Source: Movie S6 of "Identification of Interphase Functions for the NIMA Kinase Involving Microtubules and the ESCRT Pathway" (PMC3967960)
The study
The authors use genetics and live-cell spinning-disc confocal microscopy to ask whether NIMA, a kinase known for its role in mitosis, also acts outside the nucleus during interphase.

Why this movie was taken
It shows a living cell carrying nimA7, a temperature-sensitive allele, at 35°C, a semi-permissive temperature that leaves only partial NIMA function. Movie S5 is the wild-type counterpart at 35°C. The cell expresses GFP-tubulin (microtubules) and EB1-CR, EB1 tagged with the red protein chRFP (marks growing microtubule plus ends). Three views are stacked: two greyscale views and, at the bottom, a red/green colour view, apparently the two single channels and their merge. Which greyscale view is which marker is not labelled; in the merge, green is presumably tubulin and red EB1. Delay 0.81 s between frames, playback 30 fps. The caption gives a length of 7 min, which does not fit 200 frames at this delay (about 2.7 min), so the total duration is unsure. No clock or scale bar is visible.

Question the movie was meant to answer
How do microtubules and EB1 behave in a cell with partial NIMA function?

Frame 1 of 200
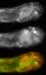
This is the growing end of an *Aspergillus* hypha, a walled tube that extends by adding membrane and wall at its rounded apex. In healthy hyphae, microtubules run lengthwise, with most plus ends near the tip pointing forward. EB1 binds those ends while they grow, forming comets that move toward the apex and vanish when the microtubule stops or shrinks. Motors use these tracks to carry cargo, and the way microtubules reach and converge on the apex helps keep growth straight. NIMA is best known for driving mitotic entry. With its function only partial here, the movie probes whether it also affects this cytoplasmic system.

The merge identifies the upper view as GFP-tubulin and the middle one as EB1-CR. Tubulin is mostly a diffuse haze, densest behind the apex, with one faint oblique filament and a compact bright spot near the tip, possibly a short microtubule, one seen end-on, or a small spindle. EB1 is concentrated in several foci toward one flank of the tip region, and the brightest does not coincide with the tubulin spot. The hypha is also wider and bent near its end, so its growth axis may have shifted earlier. One frame cannot show whether the foci are moving comets or static clusters, nor whether any of this departs from wild type.

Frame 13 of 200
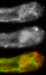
Microtubule plus ends are growing toward one flank of the tip and, on the opposite flank, back into the shank. Over about 10 s, the rear EB1 focus advances along the first flank and closes on the forward group, leaving one bright spot near the wall. This movement suggests that at least some foci are comets rather than fixed clusters, although the forward group shifts little and could include ends held or paused at the cortex. The oblique microtubule's far end points to this EB1-rich site, as expected if it is growing there. On the other flank, at least two EB1 foci move steadily rearward from the first seconds, so this region already contains ends growing away from the tip, unless whole microtubules are sliding. A fainter EB1 spot appears near the apex only at the end, so apical growth is not abolished.

The compact tubulin spot opens into a short oblique filament with little EB1 on it. It was probably a microtubule or small bundle tilted through the focal plane, making a spindle less likely. In wild-type Movie S5, EB1 foci run up both flanks and converge on the apex, so this off-centre and rearward pattern differs from that cell, though the bent tip could contribute.

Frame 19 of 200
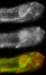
Microtubules keep growing in both directions. Along the flank opposite the bright tip cluster, two EB1 foci continue steadily rearward, away from the apex, over about 5 s. They are most simply read as plus ends growing back into the shank, though a sliding microtubule could carry its end the same way. The more forward focus trails faint EB1 toward the oblique tubulin filament, which becomes thicker and clearer beside the dense rounded region, perhaps by bundling or tilting into focus. Some microtubules here may therefore start near the tip and grow backward, adding to the forward population described earlier.

The forward cluster edges toward the apex along the cortex, then dims, which weakens the idea of a permanently held aggregate. EB1 loss fits microtubules pausing or starting to shrink, as expected once growth stops at the cortex. The short EB1-poor filament contracts to a spot and fades, through depolymerization or leaving focus. In wild-type Movie S5, about 95% of the moving cortical EB1 signal heads toward the apex, so rearward growth like this is unusual by comparison with that one cell.

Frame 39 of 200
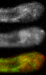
The microtubules near the tip bundle and then come apart, while growth at the apex lapses and resumes. Over about 6 to 8 s the oblique microtubule becomes continuous with the shank track and reaches the flank near the tip. A bright tubulin node forms along it, with a forward branch. The branches then separate, the bundle thins, and a new oblique filament runs toward the persistent tubulin spot. The node borders a dark oval poor in both markers. That could be an interphase nucleus, which excludes free tubulin in this fungus, making the node a possible spindle pole body; a vacuole beside a simple microtubule crossing remains an alternative.

EB1 disappears from the tip cluster within seconds, fitting transient end-binding rather than a static aggregate. A rearward focus drifts along the opposite flank and is gone by about 14 s. A single EB1 spot then appears beside the apex, so this NIMA-compromised tip still supports plus-end growth, though intermittently. The wild-type apex in Movie S5 also loses EB1 between arrivals, so such a gap alone does not mark reduced NIMA.

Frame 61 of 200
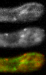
A microtubule now seems to have bent around the dome and to be growing away from the apex. About 7 s into the interval an EB1 focus appears on the shoulder and moves steadily rearward along that flank. During the same seconds the tubulin spot at the apex moves onto the shoulder, and tubulin then lines the cortex behind the focus, where the lattice of a rearward-growing microtubule should lie. Sliding, or two microtubules seen in turn, could look similar. From about 12 s another focus advances up the shank toward this one, so the flank contains microtubules of opposite polarity. A third focus also moves back, along the thickened oblique tubulin bundle. In wild-type Movie S5 no sustained EB1 track runs rearward from the tip region, so this growth is not typical of that cell.

At the apex, EB1 goes from one spot to two, almost disappears, then returns and weakens again. The branch toward the formerly persistent tubulin spot is lost, so that arrangement was temporary. The broad EB1 patch behind the apex is probably soluble or out-of-focus protein.

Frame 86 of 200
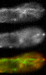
Microtubules are again delivering plus ends to the apex after another lapse. Apical EB1 brightens early, splits into two weak foci, and is gone by about 14 s. It returns only at the end, as two foci in line with a tubulin filament that runs from the central node to the tip. The filament appears within about 3 s, far faster than the comets here travel, so much of it probably came into focus rather than newly growing. Its end lies near the centre of the apex, so the earlier flank bias is not fixed.

Both growth directions persist. An EB1 focus advances steadily up the shank to the neck, while the two rearward foci move back slightly and fade. On the opposite flank, another focus moves rearward past the tubulin spot. That spot dims and returns in the same place, so it is more durable than I implied, perhaps an organizing site or stable bundle. The wild-type apex in Movie S5 also gains and loses EB1, so of these features it is the rearward growth that sets this cell apart.

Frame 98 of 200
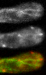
A microtubule that reached the apex seems to keep growing instead of stopping there. In the first few seconds the rear EB1 focus catches up with the apical one, then a broad EB1 patch appears on the shoulder of the dome. Tubulin brightens at the tip and then lies obliquely against that shoulder, and a single EB1 focus moves back along the flank, slows and brightens. I read this as a plus end deflected around the dome, although two separate microtubules could look the same. In wild-type Movie S5, plus ends run to the apex and lose EB1 there, and in fission yeast interphase microtubules likewise shrink at cell ends (PMC6216294). Growth past the apex therefore fits a weakened arrest with reduced NIMA, though this rests on one cell of each kind.

The node then sends two diverging filaments toward the tip, and EB1 returns at the apex near the end of one. Another EB1 focus brightens beside the node, and the comet on the opposite flank moves steadily rearward. The tubulin spot there, which I called durable, now drifts rearward and fades, so a fixed organizing site is less likely.

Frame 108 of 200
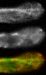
A plus end is growing forward around the shoulder of the dome. The EB1 focus that had been moving rearward fades within about 2 s, and from the same stretch of cortex a focus then brightens and advances steadily toward the apex. By the end an oblique tubulin segment lies just behind it, where the growing lattice should be. A growing end cannot simply reverse, so this is most likely a second microtubule, and it does not count against deflection of the first. Meanwhile, EB1 at the apex spreads, splits and mostly fades within 5 s, so those ends probably paused or shrank, with only a brief weak return.

At the neck, the EB1 focus beside the node moves back slightly and joins a second one into an elongated patch, while the adjoining shank tubulin thickens. Oppositely oriented microtubules may be overlapping there, though the two ends are not resolved. The fork ahead also loses definition. On the opposite flank, the bright rearward comet leaves view and a weaker one follows it, slowing, so backward growth there is recurrent, unlike in wild-type Movie S5.

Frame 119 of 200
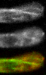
Oppositely growing microtubules appear to pass each other at the neck, supporting my overlap reading. The elongated EB1 patch compacts, then splits. One focus continues rearward and fades, while a weaker signal extends forward but cannot be followed far. EB1 later appears in the dome on the path of an oblique tubulin filament that becomes clear by the end, possibly the same or another forward-growing end.

Near the apex, the microtubules rearrange within seconds: the fork closes into one thick track that reaches the tip, then reopens into two diverging filaments. Zippering and separation would explain this, though movement through focus may contribute. The shoulder EB1 focus fades in place while a separate apical focus appears, so the shoulder microtubule did not visibly reach the apex. Apical EB1 then almost vanishes while tubulin still reaches the tip, fitting paused or shrinking ends, before a focus returns. This tip thus repeatedly loses and regains growing ends, as the wild-type apex in Movie S5 also does.

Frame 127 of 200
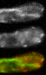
Several plus ends are now growing or held at separate sites on the dome, rather than converging on one apical point. Apical EB1 weakens and splits briefly, then recovers beside a tubulin spot. From about 3 s, a second EB1 site brightens on the neighbouring flank, where the thick tubulin track ends. A third, on the shoulder, appears within a second and then barely moves for over 5 s, which fits an end held at the cortex better than a travelling comet.

The track to the tip also shifts sideways. Its straight link to the shank becomes a kink, with an EB1-poor tubulin node between two dark ovals. Bending or re-bundling around nuclei or vacuoles could do this; a spindle pole body remains possible.

On the opposite flank, one EB1 focus moves rearward again, while another, farther forward, brightens and advances toward the tip, so growth there runs both ways. Neck EB1 fades as a spot appears ahead, too far off to call the same end. In wild-type Movie S5 the ends converge on the apex, so scattered targeting may reflect reduced NIMA, although this hypha is also wider and bent.

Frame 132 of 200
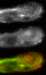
The thick microtubule track from the node to the tip is lost within about 4 s. It thins, then its tipward end draws back to a stub, and finally only a compact bright tubulin node remains. That order fits shrinkage toward an anchored end, perhaps at a spindle pole body, although tilting out of focus could contribute to so fast a loss. The dark ovals stay tubulin-poor and the shank track persists, so nothing here suggests mitotic entry, when cytoplasmic microtubules normally disassemble.

Apical and shoulder EB1 also fade, as expected once ends stop growing, while the EB1 site where the lost track had ended persists. Those ends therefore need not be the same microtubule. On that flank, the forward focus keeps advancing toward this site, at more than twice the pace of other comets here, so sliding or a sweep through focus may add to growth. A neck focus on the other flank creeps forward, then stalls and fades. Growth at this partial-NIMA tip has shifted back off-centre, for now.

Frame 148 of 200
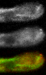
Plus ends are now growing around the dome instead of stopping where they first meet its cortex. The EB1 foci on the favoured flank move forward one behind the other, and within about 6 s EB1 sits both at the apex and on the far shoulder. A bright tubulin filament then curves along the dome, ending at the shoulder focus, as a lattice laid down behind a growing end would. EB1 nearly vanishes for a few seconds while the filament persists, suggesting a pause, before two foci reappear on the far shoulder. This is the clearest support so far for deflection, though a separate microtubule could supply the later foci. In wild-type Movie S5, EB1 foci end at the apex rather than pass it, so the failure to stop here fits weaker arrest when NIMA is reduced.

Behind the dome, a faint filament briefly links the shank track to the flank. The compact node spreads into a dimmer lengthwise filament without a clear EB1 focus, so I was probably wrong to favour shrinkage to an anchored end; a bundle tilting through focus fits better.

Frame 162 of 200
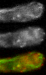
Some plus ends that rounded the dome are held at its cortex while another keeps growing away. The two far-shoulder EB1 foci separate within about 4 s, one to the shoulder and one to the apex, then both stay nearly in place for over 7 s, changing brightness. Stalled ends usually lose EB1 quickly, so these may be growing very slowly, or successive ends may be reaching the same sites. Over the same seconds a fainter EB1 focus just behind the shoulder moves steadily rearward along the flank for about 8 s. The oblique dome filament fades and tubulin instead follows the cortex from the opposite flank around the apex to the shoulder. That continuous arc supports growth around the dome, though it may contain more than one microtubule.

Farther back on the opposite flank, a very bright EB1 focus appears within about 2 s, elongates and creeps forward and inward, with tubulin behind it. By the end EB1 coincides with the compact tubulin node, probably because this comet reached it, though nucleation there is possible. Meanwhile another focus moves rearward along that cortex, so mixed-direction growth persists, unlike in wild-type Movie S5.

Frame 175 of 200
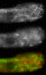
Microtubules on both sides of the dome are growing away from the apex. On the node's side, one EB1 focus brightens and moves steadily rearward along the cortex from about 2 s. On the other side, the focus held at the shoulder also shifts rearward and dims by about 6 s. Apical EB1 persists for a few seconds and nearly vanishes, then a new focus appears on the node's side of the apex and follows the first back. Tubulin ends up lying between the two, where the leading comet's lattice should be. The apical hold was therefore brief, and deflection around the apex is again plausible, although microtubules starting near the tip could look the same.

Other ends grow forward at the same time. The EB1 focus at the node leaves it and advances into the dome as the node opens into lengthwise filaments, so that coincidence was transient, fitting a passing comet or growth starting there. At the opposite neck, EB1 brightens and moves forward, then slows, with tubulin reaching it from the shank. Interphase growth continues in both directions, but the partial-NIMA apex ends the interval with little EB1.

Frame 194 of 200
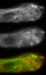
Plus-end growth now shifts to the flank opposite the node and regains the apex there. The comet that left the node angles forward and across the cell toward this flank. The neck comet I described as slowing keeps advancing until about 13 s, then dims. Another EB1 focus moves rearward from the shoulder and meets the node comet at about 8 s, so microtubules of opposite polarity probably overlap here. EB1 then returns at the tip on that side, ahead of a thick EB1-poor tubulin bundle and a thin filament running to the focus. The node comet was too far back to have reached the tip so quickly, so another microtubule probably supplied this end.

On the node's flank, the leading rearward comet travels on for about 4 s, then stalls and fades. One EB1 site stays nearly in place for over 10 s, fitting a held end or successive arrivals, while a shank focus creeps forward. The dome looks more pointed, but too abruptly for wall growth; a focus shift is likelier. Interphase arrays persist, with rearward growth from the tip region that the wild-type cell of Movie S5 does not show.

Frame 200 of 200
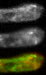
Plus ends are advancing along both flanks while the apex loses its growing end again. Apical EB1 fades within about 2 s, but the thin tubulin filament reaching it only dims and flickers. A lattice that outlasts its EB1 fits an end that has paused rather than shrunk away. Behind it, an EB1 focus on the same flank brightens and creeps steadily forward toward the thick EB1-poor bundle, with tubulin strengthening along the shank behind it. On the node's flank, the EB1 site I described as held now elongates and moves forward, so it was at most paused or has been replaced by a new end.

The node opens into an oblique filament beside the dark oval, again favouring a tilting bundle. New EB1 foci appear at the rear edge of view, probably further comets arriving from the shank.

This partial-NIMA cell thus keeps dynamic interphase microtubules. Intermittent apical EB1 also occurs in wild-type Movie S5; what separates the two cells is the direction of growth, since plus ends here have repeatedly moved away from the apex and there they almost always converge on it. One cell of each kind cannot show how general that is.

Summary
Interphase microtubules supply tracks for tip growth. EB1 binds their ends while they grow and leaves when growth stops. Assuming 0.81 s per frame, this partial-NIMA tip kept a dynamic array for about 160 s, with no convincing spindle.

From the first seconds plus ends grew toward one flank of the tip, while others moved rearward along the opposite flank. Mixed-direction growth recurred to the end. Apical EB1 came and went, with lapses around 30, 50, 65 and 95 s. From about 38 s an EB1 focus ran back along the shoulder with tubulin behind it, and from 69 to 79 s EB1 and tubulin again shifted from the apex onto the same shoulder.

Near 95 s a thick bundle ran to the tip, but it had left view by 106 s, through shrinkage or tilting. By 113 s a filament curved along the dome to the far shoulder. EB1 then stayed at two cortical sites until about 130 s, while a fainter focus moved back from the shoulder. By 141 s foci had moved away from the apex on both flanks. At the end, comets advanced along both flanks while the apex again lost EB1. The hypha did not measurably elongate.

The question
The movie, set beside Movie S5, largely answers it for one cell of each kind. Microtubules and EB1 stay dynamic with partial NIMA function, but growth loses its direction. Along the flanks of the wild-type cell about 95% of the moving cortical EB1 signal headed toward the apex; here a little under half did. Automatic tracking of sustained movements gave 20 forward and 2 rearward in wild type, against 14 and 14 here, and rearward tracks beginning near the tip occurred only in this cell. Several ends appear to pass the apex and follow the dome (frames 47–57, 86–98, 132–148), although separate microtubules could look the same. Others are held at the cortex (127 and 162). Intermittent apical EB1 occurs in both cells, so it is not a distinguishing defect. The nimA7 hypha is about twice as wide if the magnification is the same, so its shape could contribute, and more cells are needed.

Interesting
1. Microtubules probably grow around the dome. Reduced NIMA could weaken arrest or shrinkage at the apex, which in fission yeast is normal at cell ends (PMC6216294). Confidence is moderate to high for the curved path and the difference from Movie S5, low for the mechanism. Fast volumetric imaging of wild type and nimA7, at permissive temperature and 35°C, could score what each end does on reaching the apex.

2. EB1 foci repeatedly move rearward from near the tip. They could be deflected ends or microtubules starting there, perhaps at a spindle pole body if the dark oval beside the node is a nucleus. Confidence is high for the movement, low for the origin. Gamma-tubulin and nuclear markers would locate start sites, and photobleached lattice marks would separate growth from sliding.

3. EB1 lingers at some cortical sites for 5–10 s or more. Ends might be captured and grow slowly, or be replaced by new arrivals. Confidence is moderate for persistence, low for mechanism. Faster imaging with a cortical polarity marker such as TeaR, and photobleaching of single sites, could distinguish these.

